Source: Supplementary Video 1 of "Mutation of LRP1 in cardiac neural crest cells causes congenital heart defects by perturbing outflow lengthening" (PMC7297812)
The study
The authors work with mice carrying a missense mutation (C4232R) in Lrp1, found in a screen for congenital heart disease, and with lineage-specific Lrp1 deletions. They also use cultured embryonic fibroblasts (MEFs, isolated at E12.5-E13.5) to examine cell behaviour.

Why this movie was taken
It is part of the live-imaging test of focal adhesions, the contacts linking matrix to the actin cytoskeleton. MEFs were transiently transfected with fluorescent vinculin (mEmerald-vinculin, called vinculin-GFP in the text; green), which marks focal adhesions, and filmed 48-72 h later by confocal microscopy (40x oil objective, focal plane set as low as possible). Two fields are side by side, presumably one wild-type and one homozygous Lrp1 C4232R mutant MEF; the panels are unlabelled, and wild type on the left is only a guess from the figure order. The methods give one image every 45 s for 70 min, but the file has 59 frames, so its exact timing is uncertain. No clock or scale bar is visible.

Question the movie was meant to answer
How do vinculin-marked focal adhesions behave over time in each cell, and does this differ between the genotypes?

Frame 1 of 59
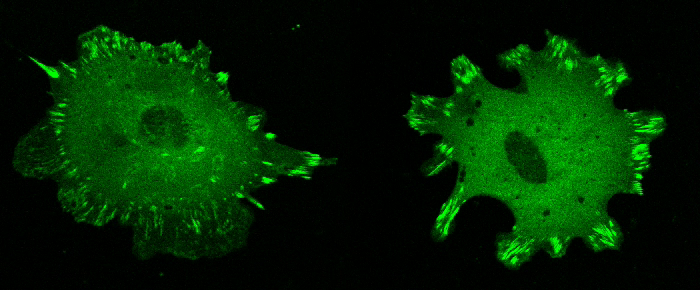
Each fibroblast grips its substrate through focal adhesions, where integrins bind matrix outside and talin and vinculin couple them to actin inside. In fibroblasts generally, small adhesions form beneath a protruding lamella, and myosin pulling on actin opens talin to bind more vinculin, so adhesions under load enlarge and elongate along the pull; later they slide or disassemble. LRP1 is an endocytic receptor that can influence integrin trafficking, so the movie asks whether the C4232R mutation alters this turnover.

Vinculin sits in two pools in both cells: a diffuse cytosolic pool, largely excluded from the nucleus, and bright elongated plaques. The left-panel cell spreads thin, faint lamellae on several sides, with many fine, radially aligned adhesions at their bases, which suggests active protrusion. It also has heavier plaques in a tapered process and a few beneath the cell body, perhaps older adhesions left behind as the edge advanced.

The right-panel cell concentrates dense plaques in separate peripheral lobes, with almost none centrally. Its edge bows inward between several of them, as expected when a contractile cortex is strung between fixed anchors, though actin is unlabelled. A single frame cannot reveal turnover, and the genotypes remain unassigned.

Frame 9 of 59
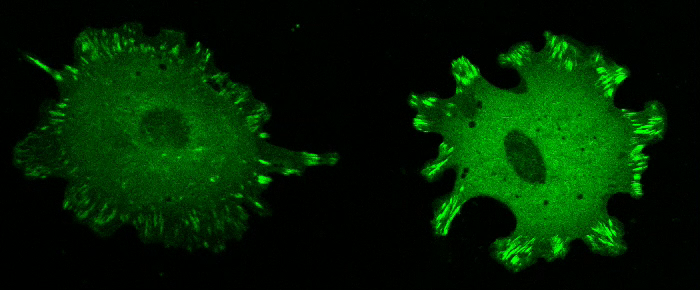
The left-panel fibroblast is replacing its adhesions, while the right-panel one mostly keeps its own. On the left cell's upper flank, thin lamella pushes out beside and past a bright adhesion cluster. The cluster then shrinks and breaks up as small new plaques line the advancing margin, so disassembly of old contacts seems paired with assembly of new ones. Vinculin-free vacuoles open beside it, and what remains of the cluster borders them. The broad lower lamella stops advancing and draws back slightly, and radial plaques now fill it. Nascent adhesions there have probably engaged actin flow and recruited vinculin under load. In the tapered process, the row of plaques along its lower edge shrinks while the cluster nearer the tip largely holds. This cell's cytosolic signal also dims, but dimming alone would not spare one group, so the row is probably disassembling.

The right-panel cell holds its lobes and inward-curved edges almost unchanged. Its plaques are remodelled locally: they thin out in one left-hand lobe, while the right-hand lobe extends a little. About nine-tenths of its adhesion area stays in place, against about seven-tenths in the left cell, so its anchors look longer-lived over these roughly 6-10 minutes, though one cell per panel cannot show a genotype effect.

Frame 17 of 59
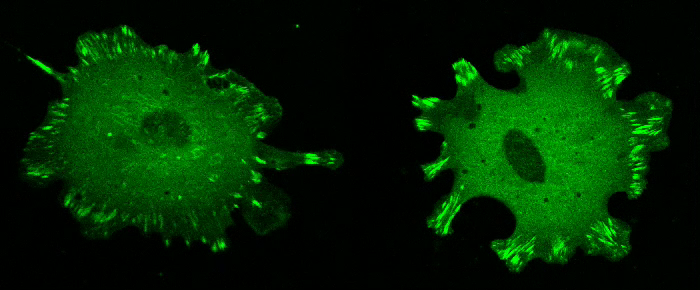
Both fibroblasts now protrude locally, with membrane advancing ahead of vinculin recruitment. On the left cell, a new lamella emerges below the tapered process and spreads into a fan almost without plaques, so probably actin polymerisation is pushing the edge out before adhesions there mature. The neighbouring upper-flank lamella, which also advances, already carries plaques. Meanwhile the left-hand lobe and the broad lower lamella draw back, and their radial plaques stay prominent near the margin, consistent with myosin pull on remaining anchors.

The right cell is less static than it first seemed: its right-hand lobe widens beyond its plaques, and thin lamella fills the gap between the upper lobes. Old plaques mostly persist behind these edges, while the small left-hand lobes narrow, hinting at weak polarisation toward the upper right.

The left cell's cytosolic signal dims and recovers, so focus or acquisition fluctuation explains the earlier dimming better than bleaching; plaque brightness alone is therefore weak evidence of turnover.

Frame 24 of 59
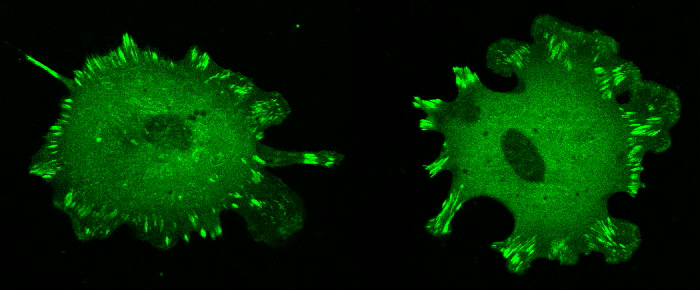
The left fibroblast is turning protrusions into adhesive and contractile edge. Its lower fan keeps spreading and now carries small plaques where it was almost bare, supporting the earlier idea that membrane advances first and vinculin follows. The upper-left and left lobes meanwhile lose their thin margins: the edge draws back onto rows of radial plaques, and several at the top bunch into a spike, as expected if myosin pulls against anchors that hold.

The same cell also carries a cluster of vinculin-free vacuoles from its upper-flank lamella to beside the nucleus, moving fast at first, then slowing and shrinking. They are probably macropinosomes, perhaps hauled by dynein along microtubules, though nothing here ties them to LRP1.

The right cell strengthens its polarity: the upper, right and lower-right lobes fan out past older plaques, with faint vinculin specks in the new lamella, while the left-hand anchors stay put. Both cells therefore build new adhesions, but this one keeps more of its old ones.

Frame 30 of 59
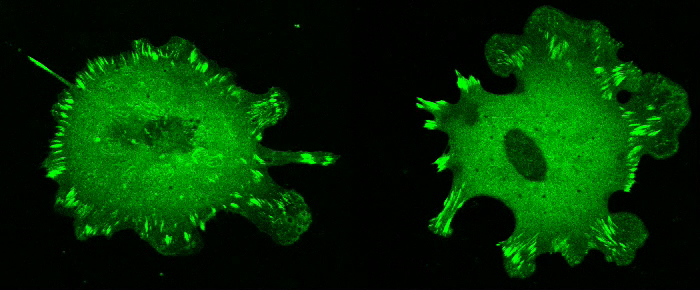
The left fibroblast reverses its upper edge from contraction to protrusion. The spike of bunched plaques shortens, then a thin lamella emerges between it and the neighbouring cluster and widens; only later do fine plaques and specks appear inside. Those loaded anchors were therefore short-lived, and membrane again leads vinculin, probably through renewed actin polymerisation. The left lobe meanwhile draws back, still lined with plaques.

The lower fan narrows at its base and rounds at its tip, while plaques along its base become longer and more prominent, consistent with myosin loading the new adhesions. The vacuoles shrink to small dots at the nuclear edge, as expected if they are losing volume, although drift out of focus could contribute.

The right cell keeps extending its upper, right and lower-right lobes, with fine vinculin specks in the right lobe and older plaques behind. On the opposite side, one small lobe pulls in and its plaques become more compact while the other anchors hold, strengthening the polarity.

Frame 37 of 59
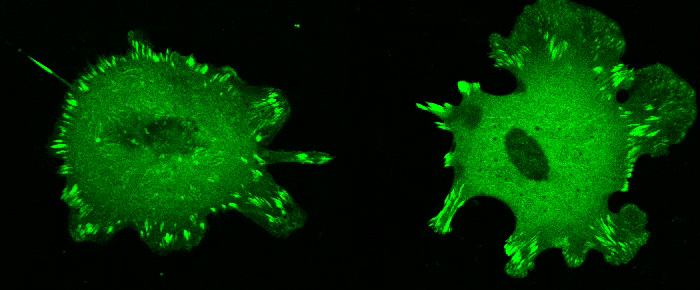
The left fibroblast shifts back toward contraction along its upper and left edges. The thin upper lamella that had just formed is withdrawn, leaving radial plaques at the margin and one small, plaque-bearing projection where the spike stood. Along the left lobe, the membrane draws in between plaques that stay put, so the edge turns serrated, as expected if myosin pulls it back while anchors hold. The lower fan also narrows, its plaques becoming larger and more prominent as its thin tip shrinks, which fits adhesion growth under load. Only the upper-flank lobe clearly broadens, carrying its plaques.

The right cell sustains protrusion instead: its upper and right lobes widen, vinculin specks spreading through them ahead of older plaques, and the upper lobe reaches the edge of the field. The lower-right lobe also enlarges, apart from a small notch in its outer margin at the end. The small lamella on the upper lobe's left side withdraws onto its plaques. On the opposite side the lower-left process keeps most of its plaques while the small middle ones dwindle, so the cell advances on one side and begins to lose grip on the other. The left cell's protrusions look shorter-lived, but this remains one cell of unassigned genotype.

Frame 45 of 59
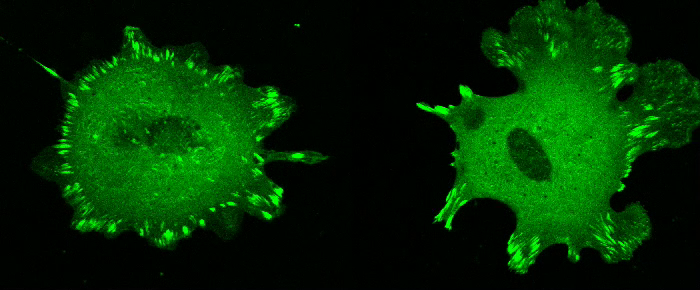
The left fibroblast first completes one retraction, then starts protruding elsewhere. Its lower fan loses its thin tip and pulls back onto plaques that now cap a shorter, concave-sided lobe, as expected when myosin draws the edge against held anchors. The tapered process also withdraws: its outermost plaques disappear and the remaining cluster slides toward the cell body. Later, thin lamellae almost free of vinculin emerge from the left edge, beside the fan and along the upper edge, ahead of existing plaque rows. Membrane again leads adhesion, and an anchored, retracted edge can resume protruding. The streak in the upper-left filament slides toward the cell, suggesting a weakening or slipping attachment in a retraction fibre.

The right fibroblast spreads its right lobe until its front leaves the field, while its upper margin, partly cropped too, becomes scalloped and re-extends leftward. Its lower-right lobe fills in its notch and enlarges a little, then starts to draw back. On the opposite side, the small middle plaques shrink and the lower-left process narrows to thin strands, so these anchors are persistent but not fixed: the rear is probably beginning to release.

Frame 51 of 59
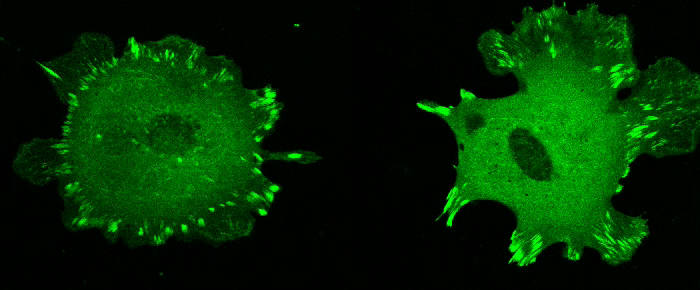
The left fibroblast enters a burst of protrusion on several fronts. Thin lamellae widen beside the upper-left filament, along the top edge, from the left margin and beside the lower fan, while the old plaque rows stay behind them as a boundary. Faint vinculin specks follow inside, so adhesion assembly again lags membrane advance. The top lamella's margin brightens, then evens out, probably a transient ruffle. The filament's streak now holds still as lamella reaches it, so that attachment seems stable rather than slipping steadily. Protrusion remains local: the upper-flank lobe loses its thin margin, and the lower fan and tapered process shorten slightly.

The right fibroblast drifts toward contraction. Its lower-right lobe draws back onto dense plaques and becomes angular, and its upper margin recedes between small points, as expected when actomyosin pulls between anchors. Spreading is now limited to the flanks of the upper lobe and to the right lobe, which still widens although its front is out of view. At the rear, most of the small middle plaques disappear and the edge smooths into an arc between the larger anchors, supporting partial rear release.

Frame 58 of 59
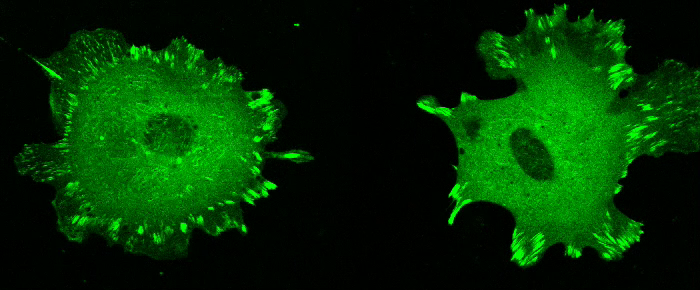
The left fibroblast turns much of its new membrane into adhesive lamella. Radial specks appear inside the upper-left lamella and left lobe, then lengthen into fine plaques, as expected when nascent adhesions engage retrograde actin flow and recruit vinculin under load. This starts before the cytosolic signal jumps in the last frame, so it is not just brighter acquisition. The left lobe's margin becomes ragged as its plaques form, and the top edge and the young lamella beside the lower fan draw into angular tips, the latter capped by a plaque, suggesting that contraction follows adhesion. Fresh, nearly bare lamellae meanwhile emerge along the left margin and underside, restarting the cycle.

The right fibroblast stays mostly contractile. Its upper margin sharpens into plaque-tipped points and its lower-right lobe pulls in further. Its right lobe keeps its plaques and stops widening where it can be seen, its front being outside the field. At the rear, the lower-left process loses an outer strand, extending the partial release. Both cells now keep roughly three-quarters of their adhesion area in place over such an interval, so the right cell's earlier advantage in persistence has gone. What still differs is the activity: the left cell advances over new ground while the right one contracts.

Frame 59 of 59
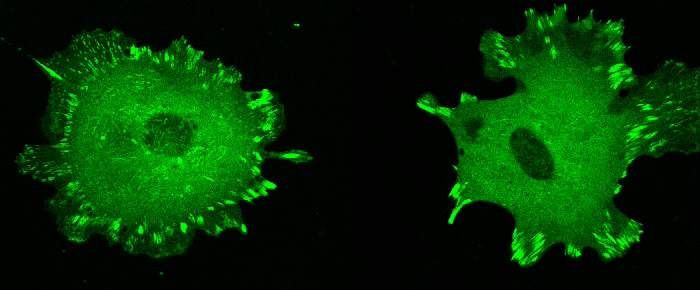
Neither fibroblast visibly changes its adhesion pattern over this single step, probably about a minute. The fine radial plaques in the left cell's upper-left lamella and left lobe keep their positions, as do the right cell's plaque-tipped points and rear anchors. The adhesions therefore outlast one frame interval, and the turnover described earlier has to be read over many frames. In other cells, part of the vinculin in an adhesion exchanges with the cytosol while the adhesion persists [PMC2627934], so a plaque that looks unchanged may still be swapping its components.

The right cell's cytosolic signal dims by about 7%, and its plaques dim by a similar 5% while holding their shape, which fits acquisition flicker better than vinculin moving between pools.

The movie ends with the left cell renewing adhesions around much of its edge and the right cell holding fewer, larger plaques. Larger does not mean original here: most of the right cell's plaques no longer overlie those it had at the start, just as in the left cell. With one cell each and no panel labels, the contrast in form cannot be assigned to the LRP1 mutation.

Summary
Focal adhesions couple matrix-bound integrins to actin. Vinculin joins as they form and come under load. Times below assume 45 s per frame, or about 72 s if the 59 frames span 70 min.

The left fibroblast cycles between protrusion and contraction around its edge. Its lower fan emerges nearly free of plaques (frame 17, 12-19 min), then gains larger ones. By frame 37 (27-43 min), its upper and left edges have retracted onto plaque rows, and its visible area is about a tenth below the start by frame 42. New lamellae spread past those rows by frame 51 (38-60 min), fill with radial plaques by frame 59 (44-70 min) and restore the lost area. Membrane therefore leads vinculin, probably driven by actin polymerisation, and myosin probably pulls the edge back; neither was labelled. The tapered process instead withdraws from about frame 24, its plaques sliding inward or vanishing.

The right fibroblast spreads by more than a fifth until about frame 43, pushing out its upper, right and lower-right lobes until the first two run out of the field. Its small rear plaques shrink and vanish. By frame 51 its upper margin is contracting into points, and its lower-right lobe pulls in until the end.

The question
Partly. The movie shows adhesion behaviour clearly, but not a genotype effect. Early on, the left cell replaces adhesions faster: over frames 1-9 (6-10 min) about 70% of its adhesion area stays in place, against about 90% in the right cell. The gap closes as the right cell spreads, and from about frame 29 both keep roughly 70-75% over the same interval. By frame 59, neither cell's plaques overlap their frame-1 positions much more than chance. The right cell's lower-left process holds longest (about 80% at frame 37, a third at 59), whereas its lower margin stays rich in plaques that have mostly moved or been replaced. The early difference may therefore reflect each cell's phase of spreading and contraction rather than a fixed turnover rate. Overlap also counts sliding as loss. With one cell each, unlabelled panels, uncertain timing, fluctuating signal and lobes cropped by the field, no genotype effect can be read. Tracked adhesion lifetimes across many genotyped cells are needed.

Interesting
1. The left cell protrudes repeatedly where it had withdrawn, as at its left lobe (frames 1, 37, 51, 59). Retained plaques may seed renewed actin assembly through local Rac signalling. The recurrence is clear, the cause a guess. Imaging vinculin with F-actin and a Rac sensor, then ablating the plaques, would test it.

2. Vinculin-free vacuoles open in the left cell's upper-flank lamella as a bright adhesion cluster breaks up (frames 3-9), stay there until frame 20, cover most of the way to the nucleus within about two frames, then shrink beside it (frames 24-30). Others with bright rims appear in the lower fan (frames 26-37). They are probably macropinosomes, though shrinkage could partly be focus drift. Elsewhere, macropinosomes carry integrins [PMC8236918] and LRP1 promotes β1-integrin uptake and recycling [PMC5667986], but nothing here shows either cargo. Fluorescent dextran, a macropinocytosis inhibitor and z-stacks would test their identity; labelled LRP1 and integrin would test the link.

3. Fine vinculin streaks lie beneath the left cell's body (frames 17, 37, 59), while the right cell's centre looks more uniform. They could be fibrillar adhesions organising fibronectin, but a small difference in focal height could explain the contrast, so confidence is low. TIRF imaging with tensin and fibronectin staining in genotyped cells would distinguish these.

